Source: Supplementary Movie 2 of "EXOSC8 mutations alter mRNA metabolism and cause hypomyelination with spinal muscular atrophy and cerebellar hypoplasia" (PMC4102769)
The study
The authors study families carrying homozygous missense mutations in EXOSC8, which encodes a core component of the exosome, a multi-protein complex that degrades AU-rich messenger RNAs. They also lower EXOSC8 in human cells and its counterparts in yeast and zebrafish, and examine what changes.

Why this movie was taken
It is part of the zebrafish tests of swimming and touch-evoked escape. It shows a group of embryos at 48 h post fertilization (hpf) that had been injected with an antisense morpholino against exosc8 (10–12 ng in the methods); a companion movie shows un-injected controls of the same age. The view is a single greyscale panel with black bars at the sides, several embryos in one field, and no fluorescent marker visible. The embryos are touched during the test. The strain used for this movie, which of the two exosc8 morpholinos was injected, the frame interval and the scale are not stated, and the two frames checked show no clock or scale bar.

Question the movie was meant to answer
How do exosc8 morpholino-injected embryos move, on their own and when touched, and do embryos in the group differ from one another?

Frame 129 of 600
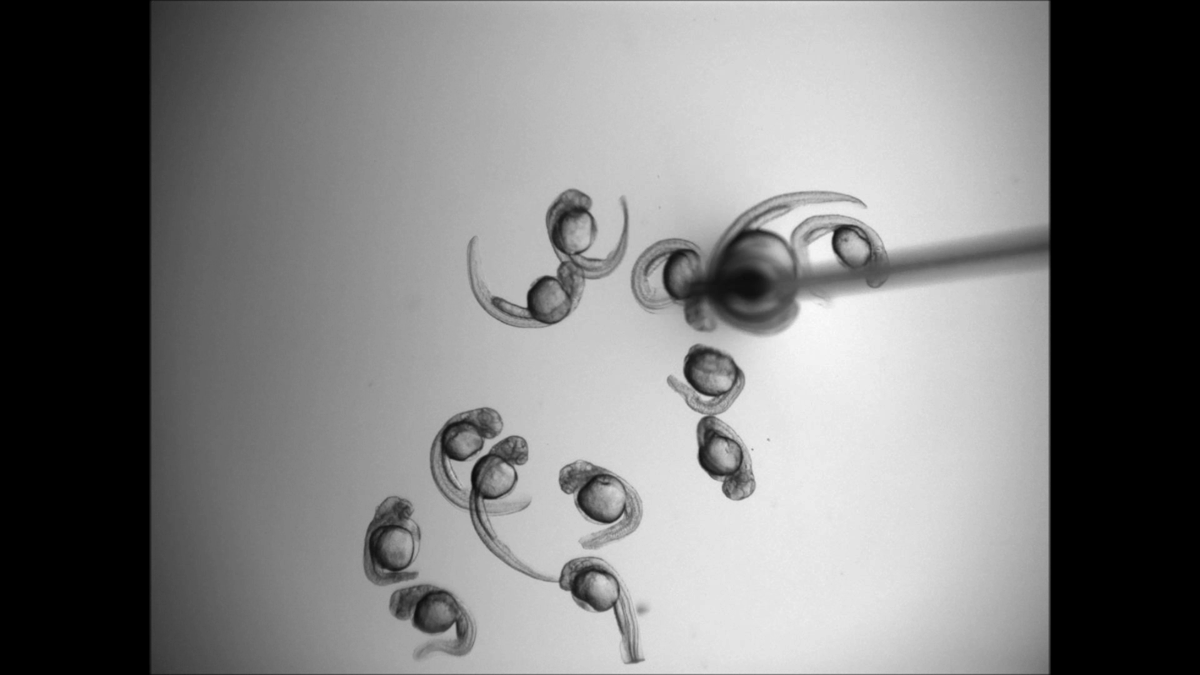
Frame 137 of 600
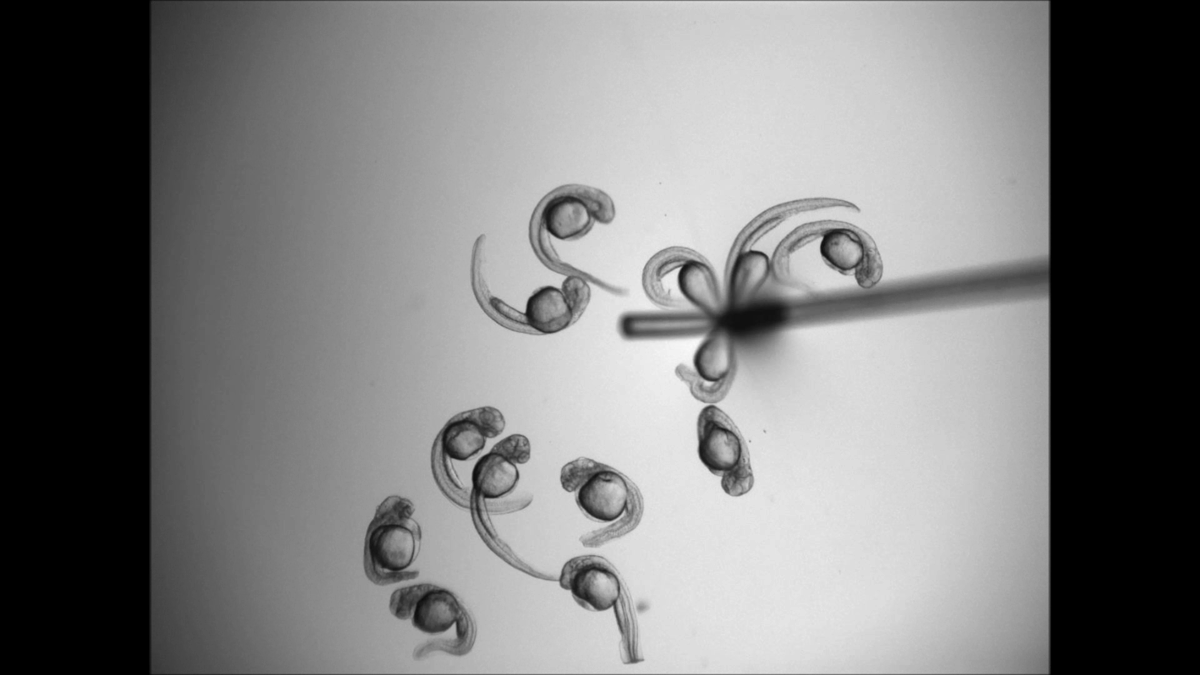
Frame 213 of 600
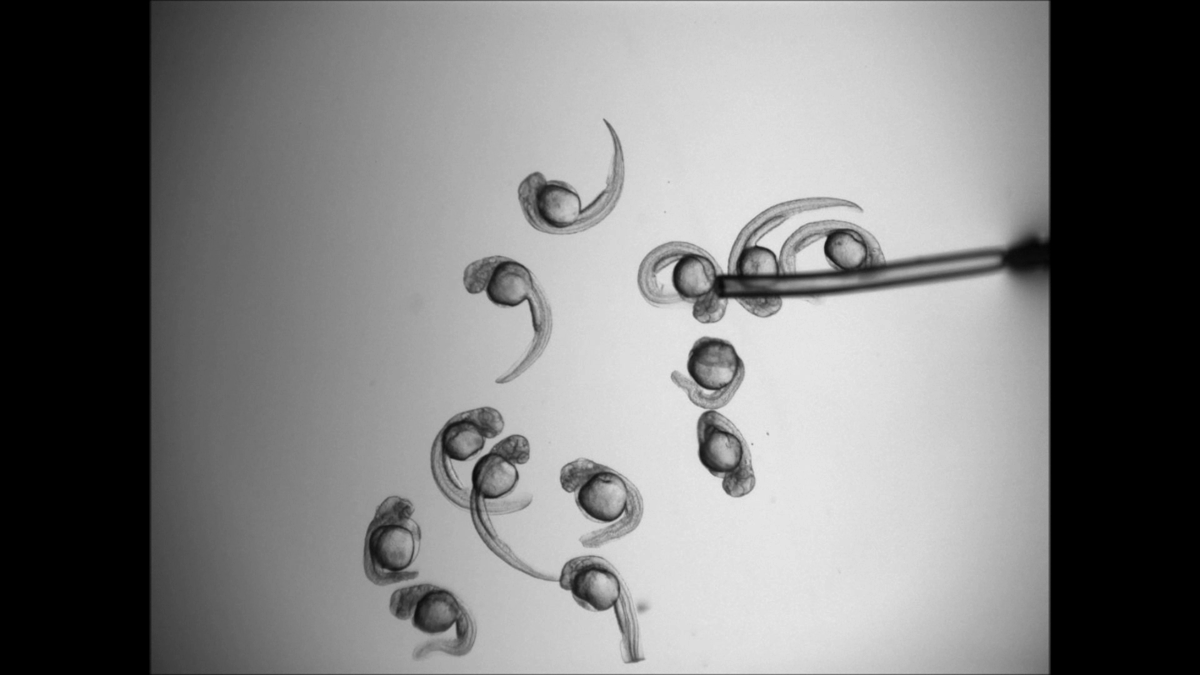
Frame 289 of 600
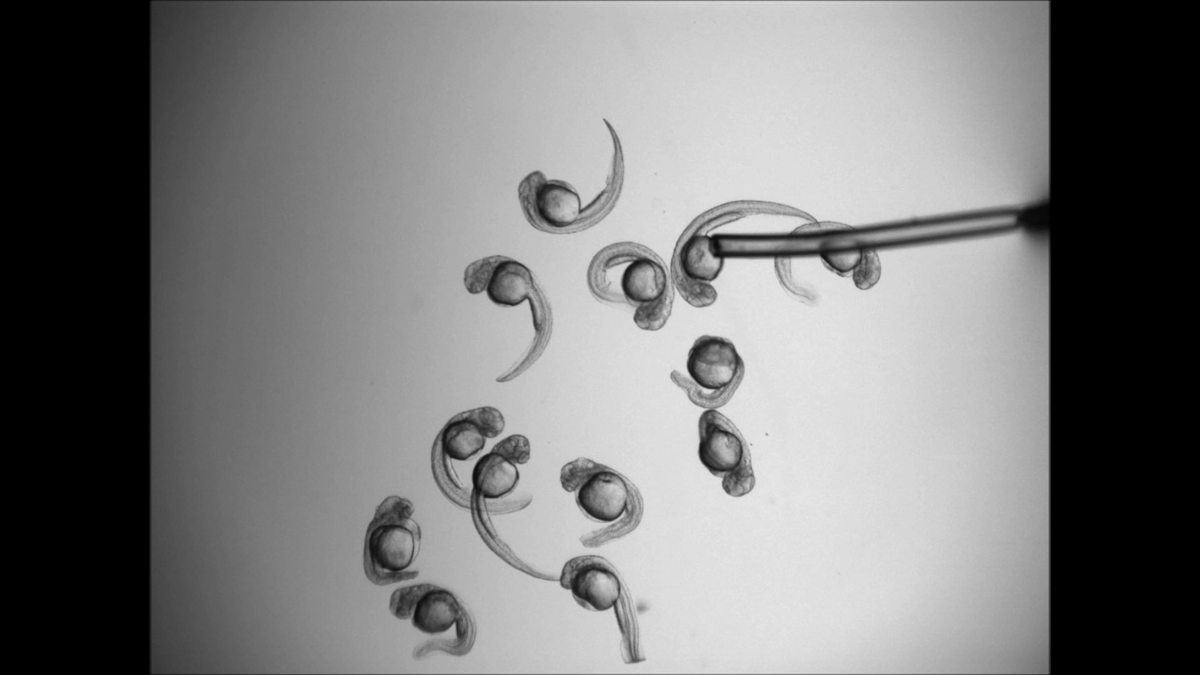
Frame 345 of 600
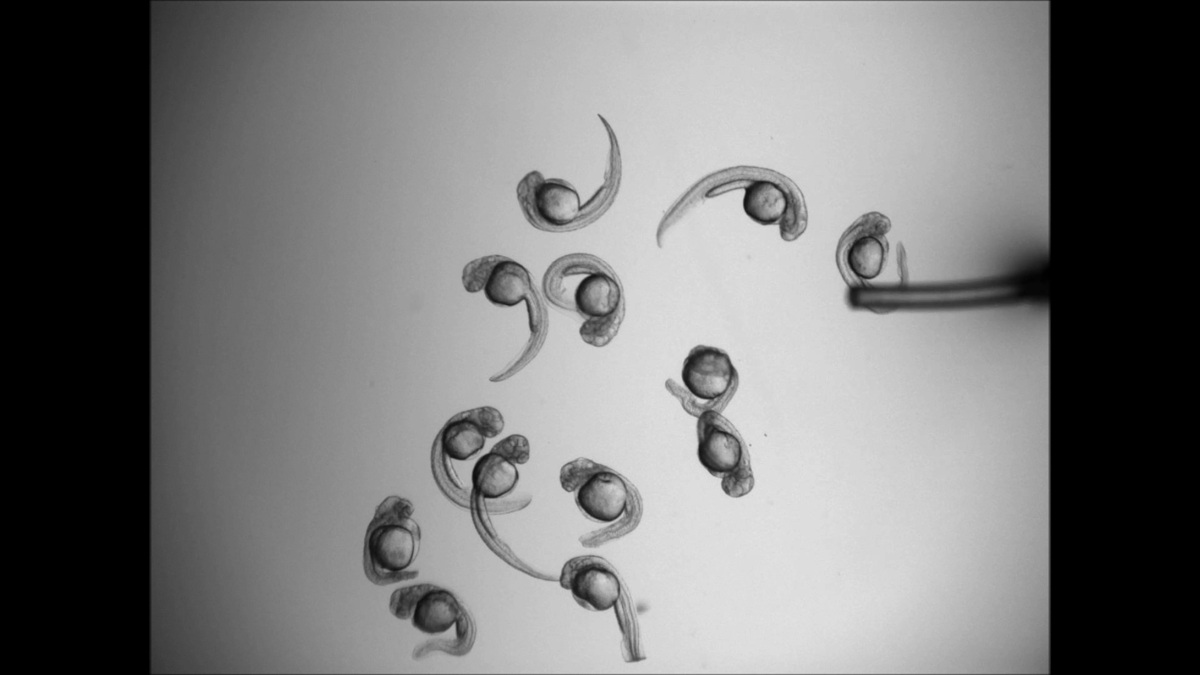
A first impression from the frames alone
Tails close toward the yolk, which is the belly side, so the 'one-sided coils' may be ventral flexion or body roll, not left-right bias. The frames show the trunk arcing round the yolk, so the concave side is ventral and the resting embryos lie on their flanks. Most strong bends close toward that same side. Established knowledge: swimming and coiling muscle acts left-right, so in an embryo lying on its flank a pure lateral bend would point toward or away from the camera and look foreshortened. In-plane closing therefore needs either a roll onto belly or back during the bout, a twisted axis, or flexion of both sides together in a ventrally curved body. Inference: left-right co-contraction, as when commissural inhibition fails, would give an in-plane ventral curl with rotation and no thrust. My earlier notes read these bends as failed left-right alternation, which this single view cannot support.

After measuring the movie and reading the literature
Curled fish embryos circle toward the belly side
Of nine touched exosc8-knockdown zebrafish embryos in this movie, five turned clearly, all with the belly side on the inside of the turn (four of them also while free of the touching tool), and at least two rolled, so this single view cannot show whether left and right muscles alternate or fire together.

Untested first: this movie cannot show which muscles fire. That needs 3D tracking and left and right motor recordings.

The first reader saw tails closing toward the yolk and asked whether supposed one-sided coils are ventral flexion, roll or co-contraction. The posture is right: responding embryos lie on a flank, bent toward the belly, and Fig. 6a shows that as their fixed shape.

The claim that most strong bends close toward the belly does not hold. In three digitised bouts, 10 of 43 frames were over 20 degrees more closed than rest and 11 were more open (sign corrected after one roll; error about 12 degrees).

A more regular feature is the turn of the whole body. Of nine touched embryos, five turned clearly, and in all five the belly was inside the turn, clockwise or anticlockwise according to the flank. Free of the tool, four of the five still turned that way, by 66 to 339 degrees. The fifth turned only 3 degrees without the tool, and one turn began as a neighbour touched it. Four of 45 head steps went the other way. Of the other four touched embryos, two did not turn, one changed by about 20 degrees, near the error, and one could not be scored.

Roll is seen in two of the five. The left pair member passes through a dorsal or ventral view and settles on its other flank. The neighbour's yolk faces the camera at frames 177-179. The upper embryo turns a full circle without flipping, so roll is not required. One control embryo rolls to a dorsal view before bending; two escape too fast to score.

The best account is that a ventrally bent embryo on its side is driven round its own arc, making its circling largely a belly-back-plane loop. That is inferred. Co-contraction is not supported: published bilateral contraction at this age shortens the body, kinks the notochord or bends it dorsally, and none of these was clear here. My length test is weak, and in one embryo its non-significant trend leans toward shortening. Alternation cannot be measured, because frames are paired and tails blur.

The source legend reports circling and Fig. 6 the curved tail; passages and figures read, including Supplementary Fig. 3, do not join them. Manganese-treated larvae show side-lying, curved spines and circling together, with unilateral bends, so a neural share remains possible.

Verdict: a caution resting on five embryos in one movie, and a new case of a known kind.

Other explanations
1. Left-right co-contraction (the first reader's inference), about 0.08. For: deep closures at f129, f177, f189, f311, f327. Against: openings are as frequent; no clear held shortening or zigzag notochord seen by eye; strychnine-treated 48 hpf embryos shorten with a zigzag notochord, and nifedipine-treated ones bend dorsally, not ventrally (PMC7438329). Projected tail length does not follow bend (Spearman 0.19, 0.33, -0.37, all p>0.18), but foreshortening makes this weak, and the negative value in the left pair member is in the direction co-contraction predicts.
2. True one-sided lateral coiling, about 0.12. For: long unilateral bends accompany circling in Mn-treated larvae (PMC4213728); not excluded here. Against: the turn follows the belly side on both flanks with the front of the body side-on.
3. Tool or neighbour pushing, about 0.15. For: it accounts for nearly all of the f501-513 turn and part of three others. Against: +66 to +339 deg tool-free in 4 embryos.
4. Selective ventral muscle activation, about 0.05; not testable here.

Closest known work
Nearest: PMC4213728 (opened, passages): Mn-treated 5 dpf larvae float on their sides, have curved spines and swim in circles; video and fictive recordings showed long unilateral bends. Same triad; cause and age differ. Left as new: only that in five exosc8 morphants the turn direction follows the belly side.
PMC4102769 (source, opened): reports the circling and the curved tails, does not link them in passages read.
PMC7438329 (opened, passages): glycine-receptor block at 48 hpf gives bilateral contraction, shortening, zigzag notochord or dorsal bend; differs.
PMC4925712 (opened, passages): bandoneon (glrbb) simultaneous contraction and shortening; differs.
PMC7295610 (opened, passages): stable exosc8/exosc9 mutants studied at 5 dpf, small heads and eyes; no circling in passages read; notes morpholino off-target effects.
PMC5986733 (opened, find returned no match) and PMC11282723 (opened, not relevant).

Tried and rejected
Automatic segmentation: embryos and tool merge, so points were set by eye. Tail shortening as a co-contraction test: uninformative because of foreshortening. Left-right alternation timing: not possible with paired frames, unknown interval and blur. Tool-free test: run, passed by 4 of 5 embryos and failed by the f501-513 embryo. Control plane test: one embryo rolls, two escape too fast to score. Full roll as a general requirement: rejected, since the upper embryo turns without flipping. Sign after the left pair member's roll (f327-329) was corrected by hand.

